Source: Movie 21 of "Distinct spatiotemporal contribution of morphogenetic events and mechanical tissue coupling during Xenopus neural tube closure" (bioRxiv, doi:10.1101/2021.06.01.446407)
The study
The authors film living frog embryos at neurula stages, track single cells, and use morpholino knockdown and light-triggered ATP release to ask what convergent extension and apical constriction in the neural plate contribute to closure, and what role the neighbouring surface ectoderm plays.

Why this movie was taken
It follows surface ectoderm cells in a control embryo (left) and in an embryo in which Shroom3, a known regulator of apical constriction, was knocked down in the neural plate by morpholino injection into dorsal blastomeres (right). The text says dorsal/anterior surface ectoderm was analysed, in the period of apical constriction. The neural plate midline is towards the right side. Coloured dots are individually tracked cells and lines are their paths; the colours appear only to tell cells apart. Magenta is fluorescence; the paper does not name the marker for this movie. Confocal time lapse, one frame every 3 min, 21 frames. No clock or scale bar is visible.

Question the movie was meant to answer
How do surface ectoderm cells move in the control and in the Shroom3 morphant embryo, in direction, distance and speed?

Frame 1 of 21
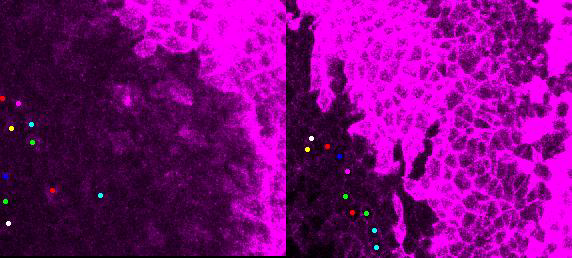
Two joined epithelia are in view: the neural plate toward the midline and the surface ectoderm lateral to it. In vertebrate neural plates, Shroom3 recruits Rho kinase to apical junctions, where actomyosin contracts, narrowing the cell apices and helping bend the plate. As the folds rise and meet, surface ectoderm must move medially to cover the closing tube. Because the sheets adhere at their border, the ectoderm could be towed by the shrinking plate, or could advance by forces of its own. Removing Shroom3 from the plate tests this: towed ectoderm should slow or stop, while self-driven ectoderm should keep moving.

At this starting point ten cells are marked in each embryo, with no paths yet, all in weakly fluorescent lateral tissue. The strong signal in the medial tissue probably marks descendants of injected dorsal blastomeres, so its ragged edge, interrupted in the morphant by dark gaps that may be unlabelled cells, may only approximate the neural border. Morphant medial cells form a sheet of distinct polygonal outlines, while signal saturation hides most control outlines, so apical areas cannot be compared fairly. Most tracked control cells also start farther from the labelled edge than the morphant ones, which matters when comparing their movement.

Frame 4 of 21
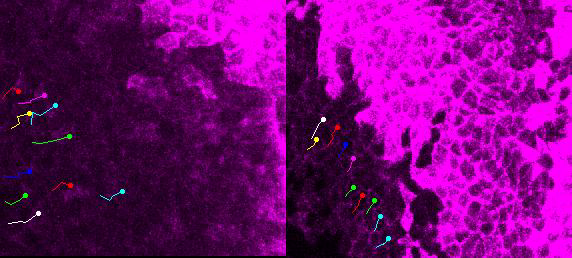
The surface ectoderm is already moving in both embryos, but with different directions. Over 9 minutes all ten control cells travel mainly toward the midline, while morphant cells take shorter paths that run more parallel to the midline than toward it. On screen, morphant cells cover roughly two-thirds of the control distance and about a third of its medial component, although no scale bar confirms equal magnification.

In the control, the labelled tissue border retreats medially about as far as the ectoderm advances, so the sheets move together. This fits plate narrowing that tows the ectoderm, but also an ectoderm that pushes, or whole-embryo drift. In the morphant, the labelled border shifts with the nearby ectoderm, yet labelled tissue beside the midline moves only about a third as far medially at the same axial speed. The morphant plate is therefore still narrowing, by 3-4% across the part in view, which drift alone cannot produce; the axial component is shared by the whole field and could be tissue flow or drift. Loss of Shroom3 has not stopped the ectoderm; reduced medial progress suggests that plate constriction contributes, but the interval is short and the tracked regions differ.

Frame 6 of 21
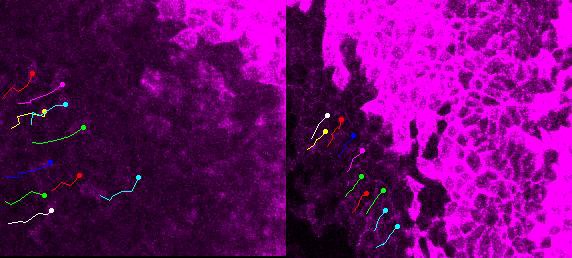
Surface ectoderm keeps moving in both embryos, and the difference lies mostly in the medial direction. Over these 6 minutes, control and morphant cells shift by similar on-screen amounts parallel to the midline, but morphant cells advance toward it just under half as far, for a total path about 60% of the control. Their steps are uneven: several morphant cells, including the one beside the labelled edge's projecting tip, pause before moving, and some control cells stall or turn.

In each embryo the ectoderm and adjacent labelled tissue still travel at similar rates. The morphant's unlabelled gaps move obliquely with little change in shape, but the plate edge again gains more than twice the medial distance of tissue beside the midline, so the plate narrows by a further 3% while its cells are not contracting strongly. Probably the morphant's persistent medial progress follows this narrowing, perhaps by convergent extension, while Shroom3-dependent constriction adds the larger medial pull of the control. Ectodermal pushing and tracked-region differences remain caveats.

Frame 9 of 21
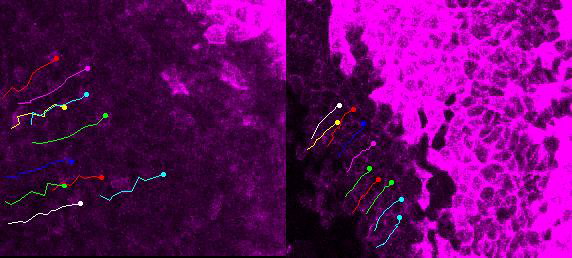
The two ectoderms now diverge in speed as well as direction: control cells accelerate toward the midline while morphant cells lose medial speed. In the first 3 minutes the morphant's medial step is about three-quarters of the control's on screen. Control steps then lengthen to about one and a half times their first size, while morphant steps fall to less than half, with several cells making almost no medial progress in the last step. Overall, morphant cells gain slightly under half the control medial distance, although their component parallel to the midline is about 1.3 times as large.

The control's strongly labelled edge retreats medially about a fifth faster than the tracked cells behind it, and its gap to weakly labelled cells widens, as expected if the narrowing plate pulls the ectoderm and stretches it. In the morphant, the edge and nearby ectoderm move together obliquely while tissue beside the midline lags medially, so that plate keeps narrowing, by about 5% here. Probably Shroom3-dependent constriction supplies the control's extra medial pull, while some slower narrowing and an axial flow persist without it. Three steps are few, and ectodermal pushing remains possible.

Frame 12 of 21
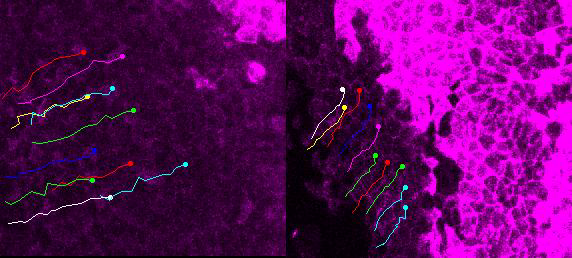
Control surface ectoderm keeps up its medial advance while morphant ectoderm slows sharply in its approach to the midline. Control cells make steady 3-minute steps overall, whereas morphant medial movement drops after the first step to about an eighth of the control's, ending with several cells making no medial progress or edging back. Over the interval, morphant cells gain about a quarter of the control medial distance, yet move nearly twice as far parallel to the midline. Plate tissue beside the morphant midline slides axially just as far, so this is a flow of the whole visible region, not a behaviour of the ectoderm alone; convergent extension or drift could produce it.

The morphant plate's edge moves almost exactly with neighbouring ectoderm and still gains on the midline tissue, so the plate narrows by about 5%. Its cell apices show no obvious shrinkage, so the sheets appear mechanically coupled but with weak medial traction. In the control, the labelled edge advances slightly faster than the tracked ectoderm and its gap to weakly labelled cells keeps widening, so the tissue between them is still being stretched. One isolated labelled control cell changes from elongated to round, perhaps entering mitosis.

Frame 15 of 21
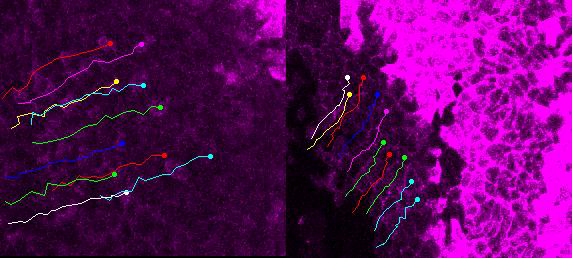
The control ectoderm keeps moving toward the midline and speeds up slightly, while the morphant ectoderm still slides mainly along the axis. On screen, control cells make two similar medial steps, then one about a third longer. Morphant cells recover some medial movement in the first step, then it dwindles again. Over 9 minutes they gain about a quarter of the control medial distance, yet still move about 1.4 times as far parallel to the midline.

The morphant cells farther along the direction of travel move faster along the axis than those behind, so their group lengthens slightly. In a wider recording of this same embryo, the flow is toward the broad head end of the plate, while caudal plate moves the opposite way. The slide is therefore probably axis extension and not drift of the embryo. The neighbouring labelled tissue and its gaps move with the ectoderm, and most plate cells keep broad apices; plate narrowing is slower here, about 3%, consistent with weak constriction and little medial pull. In the control, the labelled edge and ectoderm now advance at similar rates. The isolated rounded cell, joined by a paler lobe, reaches the medial limit of view, so whether it divides cannot be judged.

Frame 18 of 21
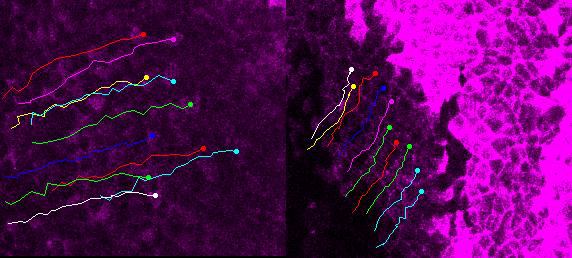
Control surface ectoderm keeps advancing toward the midline at a nearly steady rate, while morphant ectoderm gains only about a fifth as much medial distance on screen, the widest difference so far, yet moves more than twice as far parallel to the midline. Morphant medial progress is tiny for two steps and then partly recovers, so this tissue moves intermittently toward the midline instead of stopping for good.

The morphant cells in the lead now move more slowly along the axis than most of those behind, and the group's overall length hardly changes, so the ectoderm itself is not extending steadily. It travels with the plate beside it: edge, gaps and midline tissue all slide axially at nearly the same rate, while the edge closes on the midline and the plate narrows by 4-5%. Plate apices remain broad, so the two tissues still seem coupled, with slow plate narrowing but no strong constriction to draw the ectoderm medially. The control's strongly labelled edge has almost left view, so plate-ectoderm coupling there can no longer be followed; control movement fits sustained medial traction but cannot alone exclude pushing or drift.

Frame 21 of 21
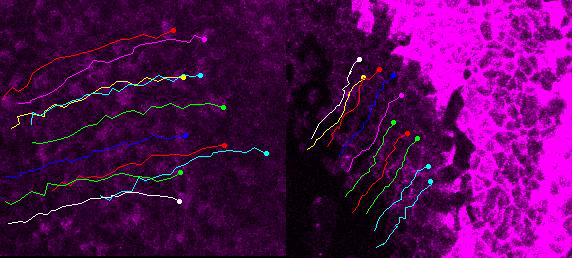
The control surface ectoderm ends the movie travelling almost straight toward the midline, while the morphant ectoderm still slides obliquely. In these 9 minutes control cells make uneven but consistently medial steps with almost no net axial shift; morphant cells gain little over a quarter of that medial distance. Over the hour, net morphant displacement is about half the control's on screen: roughly 30% medially but about 1.7 times as far along the axis. Since the ectoderm lies outside the main labelled territory, this probably reflects a non-autonomous requirement for plate Shroom3, with constriction supplying much of the medial pull.

The morphant plate is still narrowing, by about 5% here, and by about a quarter over the hour with slight axial lengthening. Its labelled edge and the tracked ectoderm cover nearly the same medial distance over that hour, so the residual ectodermal advance can be explained by following a plate that converges slowly without strong constriction. The lower unlabelled patch beside the ectoderm narrows slightly because its lateral side advances more than its plate side, the same gradient as in the surrounding plate. Broad plate apices persist. Motion alone cannot say whether the plate pulls or the ectoderm pushes, and different tracked regions and unconfirmed scale limit the comparison.

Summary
The neural plate and surface ectoderm are joined epithelia, so force in one can move the other. In vertebrate neural plates, Shroom3 recruits Rho kinase, and actomyosin then narrows the cell apices [PMC4163662]. From 0 to 15 min, ectoderm in both embryos moves obliquely, but control cells already advance about 2.5 times as far medially. From 15 to 33 min, control cells advance steadily, whereas morphant medial progress fades and axial sliding continues. It then recovers only intermittently. By 42-60 min, control movement is faster and almost purely medial, while morphant cells still slide obliquely. Between 15 and 33 min the control labelled edge retreats about a fifth faster than the ectoderm behind it, as if pulling it. Morphant plate cells keep broad apices, yet the plate in view narrows by about a quarter over the hour, lengthens by less than a tenth, and its edge travels with the ectoderm. The likely explanation is that constriction supplies much of the control's medial pull, and that slower plate convergence carries the morphant ectoderm. No force was measured.

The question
The movie answers this clearly for the tracked cells and only partly for cause. All ten control cells move mainly toward the midline as a cohesive group, and their medial speed rises by about one third between frames 1-6 and 15-21. Morphant cells move obliquely, more along the axis than medially. By frame 21 their net displacement, and so average net speed, is about half the control's on screen: roughly 30% medially but 1.7 times axially. Frames 6, 12 and 21 show the divergence. Whole-embryo drift cannot explain the main morphant motion: in a wider recording of that embryo both plate edges move toward the midline, and caudal tissue moves opposite to this region. A small sideways shift remains, so the true morphant medial advance may be nearer a quarter of the control's. Having one embryo per condition, different tracked regions, untested control drift and no scale bar prevents absolute speeds or proof that the plate pulls the ectoderm.

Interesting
1. The control tracked group lengthens along the axis by about one third, against roughly one eighth in the morphant, with slight mediolateral shortening in the control. Ectoderm may deform as it is drawn in. Moderate confidence in the pattern, low in the cause, since rotation or curvature could contribute. Test: segment membrane-labelled cells and separate shape change from neighbour exchange.

2. Morphant ectoderm slides toward the head at the same rate as the plate beside it, while caudal plate moves the other way, so ectoderm probably rides on axis extension that continues without strong constriction. In other work, convergent extension elongates the hindbrain and spinal cord but not the forebrain and midbrain [PMC9010020], so this rostral tissue may be pushed forward by extension behind it. Moderate confidence in the flow, low to moderate in the cause. Test: block planar cell polarity signalling in the plate, with and without Shroom3, and track both tissues.

3. A dark patch at the morphant border narrows by about a third, gradually over the hour, only slightly more than the plate around it. It may simply share the plate's convergence; alternatively, its cells may have escaped the morpholino and still constrict. Low confidence, as their identity is unknown. Test: use a lineage tracer, image myosin and apical area, then laser-cut either side of the patch.

